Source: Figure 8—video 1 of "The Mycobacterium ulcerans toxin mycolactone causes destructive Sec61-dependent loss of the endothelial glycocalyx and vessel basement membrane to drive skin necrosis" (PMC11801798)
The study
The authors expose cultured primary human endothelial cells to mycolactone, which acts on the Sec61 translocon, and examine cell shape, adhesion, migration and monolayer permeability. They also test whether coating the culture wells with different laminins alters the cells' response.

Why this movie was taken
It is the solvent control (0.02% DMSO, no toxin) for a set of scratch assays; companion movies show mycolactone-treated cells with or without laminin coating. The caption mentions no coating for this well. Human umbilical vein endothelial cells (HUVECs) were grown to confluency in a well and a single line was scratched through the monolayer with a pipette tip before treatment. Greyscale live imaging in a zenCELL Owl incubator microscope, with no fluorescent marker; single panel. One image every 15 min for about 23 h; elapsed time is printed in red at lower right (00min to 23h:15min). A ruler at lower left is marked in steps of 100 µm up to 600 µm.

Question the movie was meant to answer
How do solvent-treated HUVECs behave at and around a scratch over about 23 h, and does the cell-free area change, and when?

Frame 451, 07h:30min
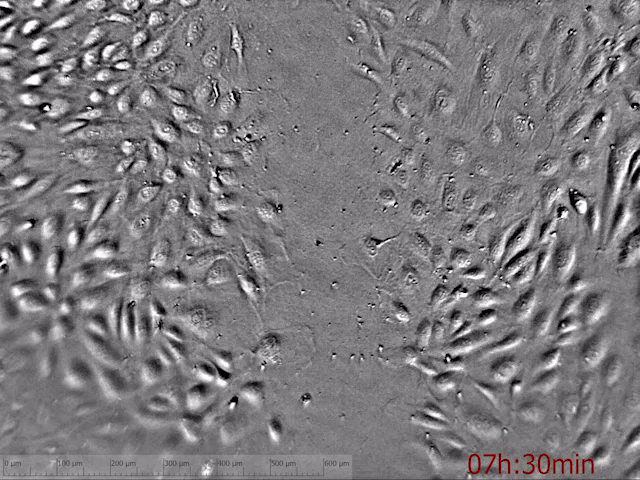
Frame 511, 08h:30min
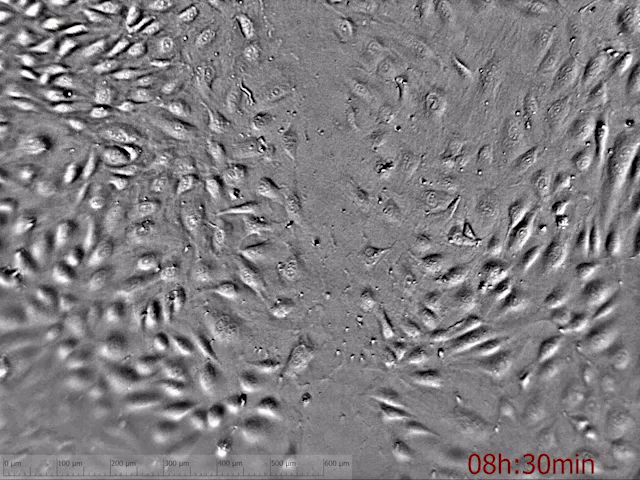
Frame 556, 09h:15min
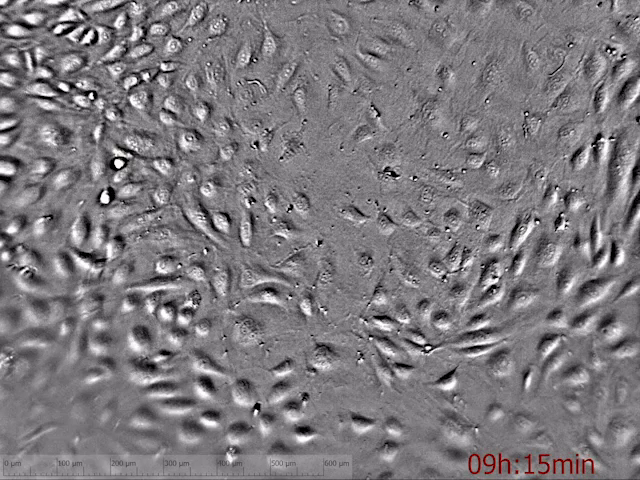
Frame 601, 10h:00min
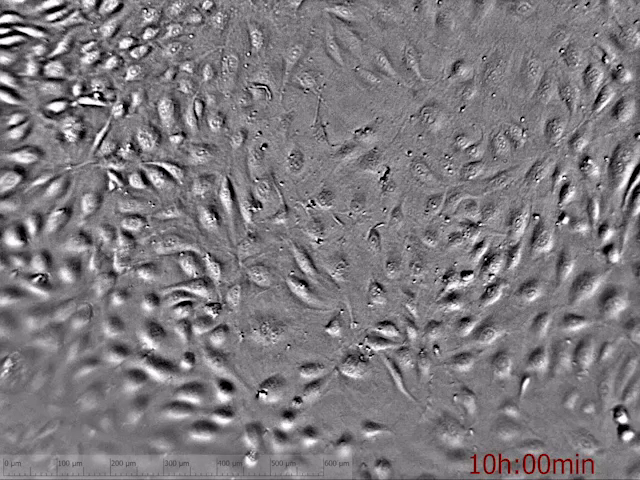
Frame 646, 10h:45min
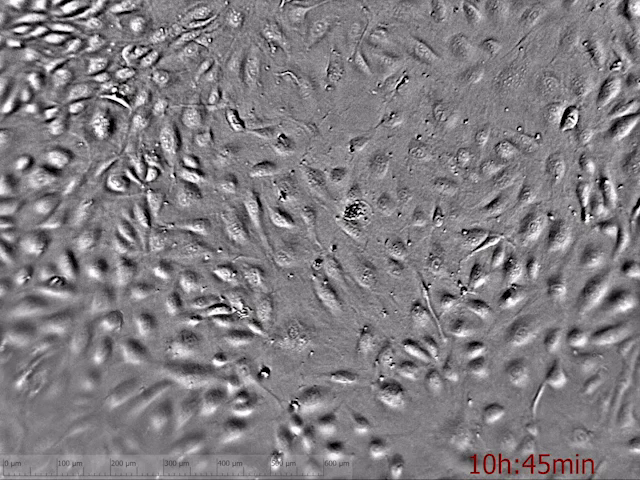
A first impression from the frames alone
Traffic jam behind one oversized, slow cell: neighbours repeatedly bunch on its upstream side. Seen: from about 07h15-08h30 a palisade of slender, refractile cells stands side by side just upstream of an unusually large, flat, granular cell. A compressed group is found there again at 10h00-11h45, and as a tight bright bunch at about 13h45 that flattens by about 15h00. The notes describe the slender cells, the bunching and the slow cell separately, not as one recurring structure. Inference: the big cell may advance more slowly than the followers arriving behind it, so a single cell could act as a mechanical obstacle that compresses and realigns neighbours in a moving sheet. The same cells need not make up each bunch.

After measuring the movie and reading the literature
Cells crowd behind a giant, faster-moving cell
In one healing sheet of human vessel-lining cells, neighbours crowd behind one unusually large cell, but that cell moved faster on average than the cells behind it from 7 to 10.75 hours, so a slow-obstacle traffic jam does not explain the crowding first seen there.

Two limits come first. This is one giant cell in one well, and the decisive control, whether average-sized cells also outpace the cells behind them, was not run. No companion movie is a control scratch.

One cell in the left sheet is plainly outsized: a flat granular nuclear region in a clear disc, followed from about 5 h to the end. Neighbours do bunch behind it at about 7-8.75 h, 10-11.5 h and 13.25-15 h. Behind it, refractile area exceeds 88-100% of cells in the same image column before 15 h, but it is still at the 99th percentile at 15-18.75 h, so this is a lasting excess rather than three events. Crowding is not confined upstream: the side below is nearly as full and slender cells line the downstream border. Adjusted for distance to the gap in both sheets, the asymmetry is ordinary, 59th percentile. The third bunch probably includes a division.

A jam needs a giant slower than its followers. In 4 of 4 windows from 7 to 10.75 h the giant was faster than the mean of the cells behind it (36-52 against 10-24 µm/h). Eight of eight hand-seeded followers ended further behind by 10h00-10h15, although only two tracks are clear and the others are small, faulty or possibly swapped. The giant was not faster than cells beside or ahead of it, and at 7-8 h was slower than both. It therefore looks like a member of its row, with slower cells behind. At 10.75-13.5 h, around and after closure, the order reverses in 2 of 2 windows (38 against 22; 11 against -2), but the two usable tracks first recede and then close by about 10 px or less net. A brief late catch-up is possible, not established.

The field jumps by about 17 px between 10h30 and 10h45; this was removed.

The likeliest account is ordinary: dense cells lag behind spread ones, and neighbours lie along a broad footprint. Alignment around the giant is above most controls in six of six windows (86th-100th percentile). The causes are untested. Published work links larger effective cell radius to faster collective movement (PMC5990758); slow, persistent giant cancer cells (PMC6085392) point the other way. The source paper plots closure and counts only. A size-crowding test was positive in 0 of 5 scratch movies, but its size measure is weak.

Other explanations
(1) Slow-obstacle traffic jam. For: upstream excess over same-column controls; giant slower than cells above and ahead at 7-8 h; followers faster in 2 of 2 windows at 10.75-13.5 h; follower h closes from -61 to -51 px by 13 h. Against: 0 of 4 windows at 7-10.75 h has faster followers; crowding is not confined upstream; in the late phase track g first recedes (-32 to -42 px, 10.75-12 h) before closing to -29, and h recedes to -67 before closing. About 0.05 for the whole episode, 0.2 for 10.75-13.5 h alone.
(2) Regional crowding of the lower left sheet, the giant being a passenger. For: 59th percentile after distance adjustment; upstream and below both dense. Against: same-column refractile percentiles of 88-100. About 0.45; compatible with the best account.
(3) Division, debris-laden cells and focus halo raise the brightness. For: dark granular body in the bunch from f481 to f766; division-like doublet f841-856. Against: slender aligned shapes are real. About 0.5 as a contributor to bunch three.
(4) Stage movement or repeated frames. Both exist, but bunches are seen before and after. Rejected as the cause.

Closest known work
Nearest opened: PMC5990758 (passages). Same: cell velocity rises linearly with effective cell radius, density falls toward the front, advancing cells pull followers. Differs: population averages under blocked proliferation, not one outsized cell among small ones. It reports no direct dependence on distance to the front, so it fits the size/density part of my account better than a pure position gradient.
PMC6085392 (passages): polyploid giant cancer cells are slower but more persistent; this speaks for the rival of a slow giant. Differs: random migration of cancer cells, no crowding measured.
Abstract only: PMC6110746 (followers determine leaders); PMC8835708 (giant multinucleated endothelial cells in aorta). Nuclear number was not resolved here.
Left as new: only the description of one such cell with crowded, side-on neighbours. None of the seven searches returned that description.

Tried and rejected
TV-L1 flow ran out of time and was not used. Size against asymmetry in all five scratch movies: null, weak proxy. The DMSO HDMEC movie has no scratch and no upstream side. Chain tracks were checked by overlay: after about 11 h the debris-cell track is on a neighbour and is not used; c, d and f are reported with their faults. The giant's apparent leap at 10h45 is stage motion. Not run: the same velocity comparison for average-sized cells.

